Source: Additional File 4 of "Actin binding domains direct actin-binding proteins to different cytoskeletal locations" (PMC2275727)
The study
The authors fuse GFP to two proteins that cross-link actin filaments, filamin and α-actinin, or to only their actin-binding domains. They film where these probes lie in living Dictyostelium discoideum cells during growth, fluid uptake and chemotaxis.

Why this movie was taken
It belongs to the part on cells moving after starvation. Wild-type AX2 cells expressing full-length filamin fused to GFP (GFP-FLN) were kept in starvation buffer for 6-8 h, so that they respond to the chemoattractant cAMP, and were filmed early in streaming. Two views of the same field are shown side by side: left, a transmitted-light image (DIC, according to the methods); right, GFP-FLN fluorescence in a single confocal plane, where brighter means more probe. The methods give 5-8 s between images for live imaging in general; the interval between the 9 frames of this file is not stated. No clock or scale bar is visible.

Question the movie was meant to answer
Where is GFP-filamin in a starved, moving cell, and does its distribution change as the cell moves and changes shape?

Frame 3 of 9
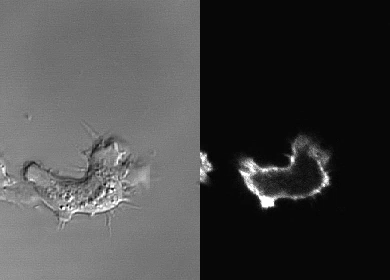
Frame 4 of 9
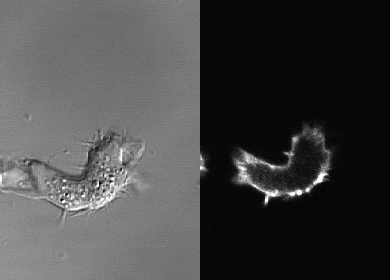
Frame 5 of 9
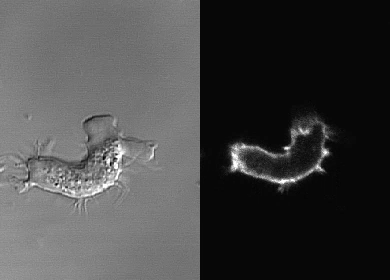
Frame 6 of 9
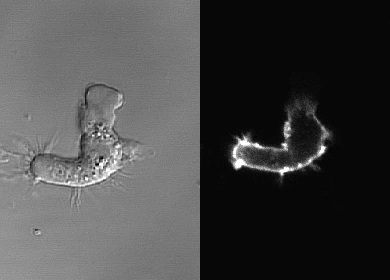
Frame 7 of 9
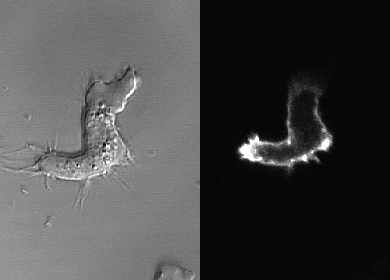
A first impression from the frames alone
A filamin arc stays inside the cell at a pseudopod base, then gives way to a thick patchy band at the side. Frames: in frame 5 a bright, irregular GFP-FLN arc crosses between granular cytoplasm and a granule-free pseudopod. In frame 6 granules have passed through, the arc is gone, and a thick, patchy, almost double band lines the inner side of the base. By frame 7 only a thin line remains. Known: when a bleb forms, membrane leaves its old cortex, which is later dismantled. Inference: the old cortex may act as a filamin-rich gate holding back granules, then break and swing or pile up against the side wall before being dismantled. That would mean the pseudopod began partly by membrane detachment. A membrane fold, or dorsal cortex crossing the focal plane, could look the same.

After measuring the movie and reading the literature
Old cell skeleton may linger beneath a new protrusion
In one crawling amoeba, in one frame, a line of the cross-linking protein filamin lies at the base of a new protrusion; it is probably old cell cortex, as the authors already described for growing cells, and the thick band seen at the side in the next frame cannot be shown to be the same material.

The tests that would decide the mechanism (membrane marker, z-stack, fast imaging) cannot be run on this file. What follows rests on one protrusion of one cell.

The cell turns by sending a clear, granule-free pseudopod up from its right end. In frame 5 a bright filamin line crosses the left half of its base. After correcting the roughly 15-pixel offset between the panels, the line lies where the granules stop. It is real: its mean ridge is 143 against about 14 in the cytoplasm, and it is sharper than the front in the other four frames measured. Per unit length it is about as bright as ordinary cortex. In frame 6 it has gone, and the inner flank carries a thick, patchy, partly double band, thin again in frame 7. The first reader saw this correctly, with one correction: granules have not clearly outrun the filamin, because in frame 6 they again stop just behind a dim filamin zone.

The likely meaning is ordinary. The source paper says that in growing cells GFP-filamin stays in the old cortex below a new protrusion, then disappears as that cortex is dismantled. Movie S1 shows this, the line falling from 129 to 66 over frames 4-8, but it appears to be the paper's own Fig. 4 cell and so adds no independent case. S5, the other polarized cell, shows a patch and no arc. Fig. 7E' and F' print the present frames without naming arc or band. Later work with the filamin actin-binding domain describes similar arcs as bleb scars lasting seconds.

Two measurements count against simple left-behind cortex: the frame 4 front was dim, and signal at the arc's place doubled from frame 4 to 5. Cortex crossing the focal plane therefore remains a serious rival. Whether the pseudopod began as a bleb is also open. Its outline is angular, and the zone just above the arc holds more filamin (42) than the body (19), which fits a network better than fluid; its tip is darker still (6).

The proposed break and swing into the side wall is not supported. There is no intermediate frame, the interval is unstated, the band gained more than the arc lost, the boxes are contaminated by movement, and equally bright patches occur elsewhere. A fuzzy flap in DIC along that flank makes a side ruffle or fold likelier (inference). The 'gate' cannot be tested, since an actin-filled front can displace organelles without one.

In short: observation confirmed, old-cortex reading likely and already in the paper, gate and swing unproven.

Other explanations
1. Arc = dorsal or ventral cortex, or a ruffle, crossing the single confocal plane: about 25%.
For: one plane only; distal pseudopod GFP is 3-9, below the body's 12-19; the arc brightened between frames 4 and 5.
Against: it coincides with the granule border; in the paper's GFP-only cell the hyaline front does fill with GFP (Fig. 6M-N, 1 cell).

2. Bleb scar (membrane detached by pressure): about 25% as the way this pseudopod began; a version of the best explanation, not exclusive of it.
For: protrusion above a cortical line; Dictyostelium blebs leave such arcs.
Against: the outline in frame 5 is broad and angular; the zone just above the arc holds 42 units of GFP against 19 in the body, so it already seems to contain filamin-bound network; the tip is darker than cytoplasm; other, fixed cells had phalloidin-positive fronts (Fig. 8 text). The paper reads such protrusions as polymerisation built on the old cortex.

3. Arc breaks and swings into the side band: about 8%.
For: adjacent, consecutive frames.
Against: the side box gained about 15,400 units, more than the arc box lost (about 13,300), and both boxes are contaminated by cell movement; no intermediate frame; equally bright patches elsewhere on the rim; 0 of 3 other movies.

4. Filamin 'gate' holding granules back: untestable here. The granule front follows a filamin zone in frames 4-6, which fits exclusion by any actin network.

5. Decoding, registration or saturation artefact: under 3%. The arc maximum is 212, unsaturated, and it is printed in Fig. 7E'.

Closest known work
Nearest: PMC2275727 (source, opened). Same probe and same sequence in growing cells. Left as new: one instance in a starved, polarized cell, and the side band, which the text does not mention.

PMC7007555 (opened): starved Ax2 cells with ABD120-GFP (the filamin actin-binding domain). Blebs 'leave behind an F-actin scar (the former cell cortex)', half-life about 4 s in controls, 11-13 s under load. Same: a filamin-domain arc at a protrusion base that vanishes. Differs: under agarose, rounded blebs, no side band in the passages read.

PMC4552846 (opened): in Dictyostelium the actin cortex remains at the bleb base, then gradually disappears; myosin II also stays. Differs: probe, and blebs induced mainly in cut cell fragments.

PMC9037949 (opened): actin scars, and gaps in them where blebs start. Differs: LifeAct; gaps, not swings. The weak right half here resembles such a gap.

PMC13064307 (opened): coronin-null hyaline zones filled with F-actin displace the endoplasmic reticulum, which could explain the granule border without a gate.

Other papers in searches 20-23, 29-31 and 37 were seen as titles and abstracts only.

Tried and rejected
- Direct comparison of DIC and GFP at equal coordinates: rejected, panels offset by about 15 px.
- Fluorescence budget for an arc-to-side transfer: inconclusive; gain exceeds loss and the moving cell contaminates both boxes, strongly in frames 8-9.
- Passive left-behind cortex alone: does not fit the doubling from frame 4 to 5.
- Granules crossing the line as proof that a gate opened: rejected, granules stay behind a filamin zone in frames 4-6.
- Side band as uniquely bright: rejected, it reaches about the rim's 90th percentile.
- S5 as a repeat: only a patch, not an arc. S2 not usable. S1 as an independent repeat: rejected, it appears to be the paper's Fig. 4 cell.
- Literature search for filamin at bleb necks or a swinging cortex: nothing found.

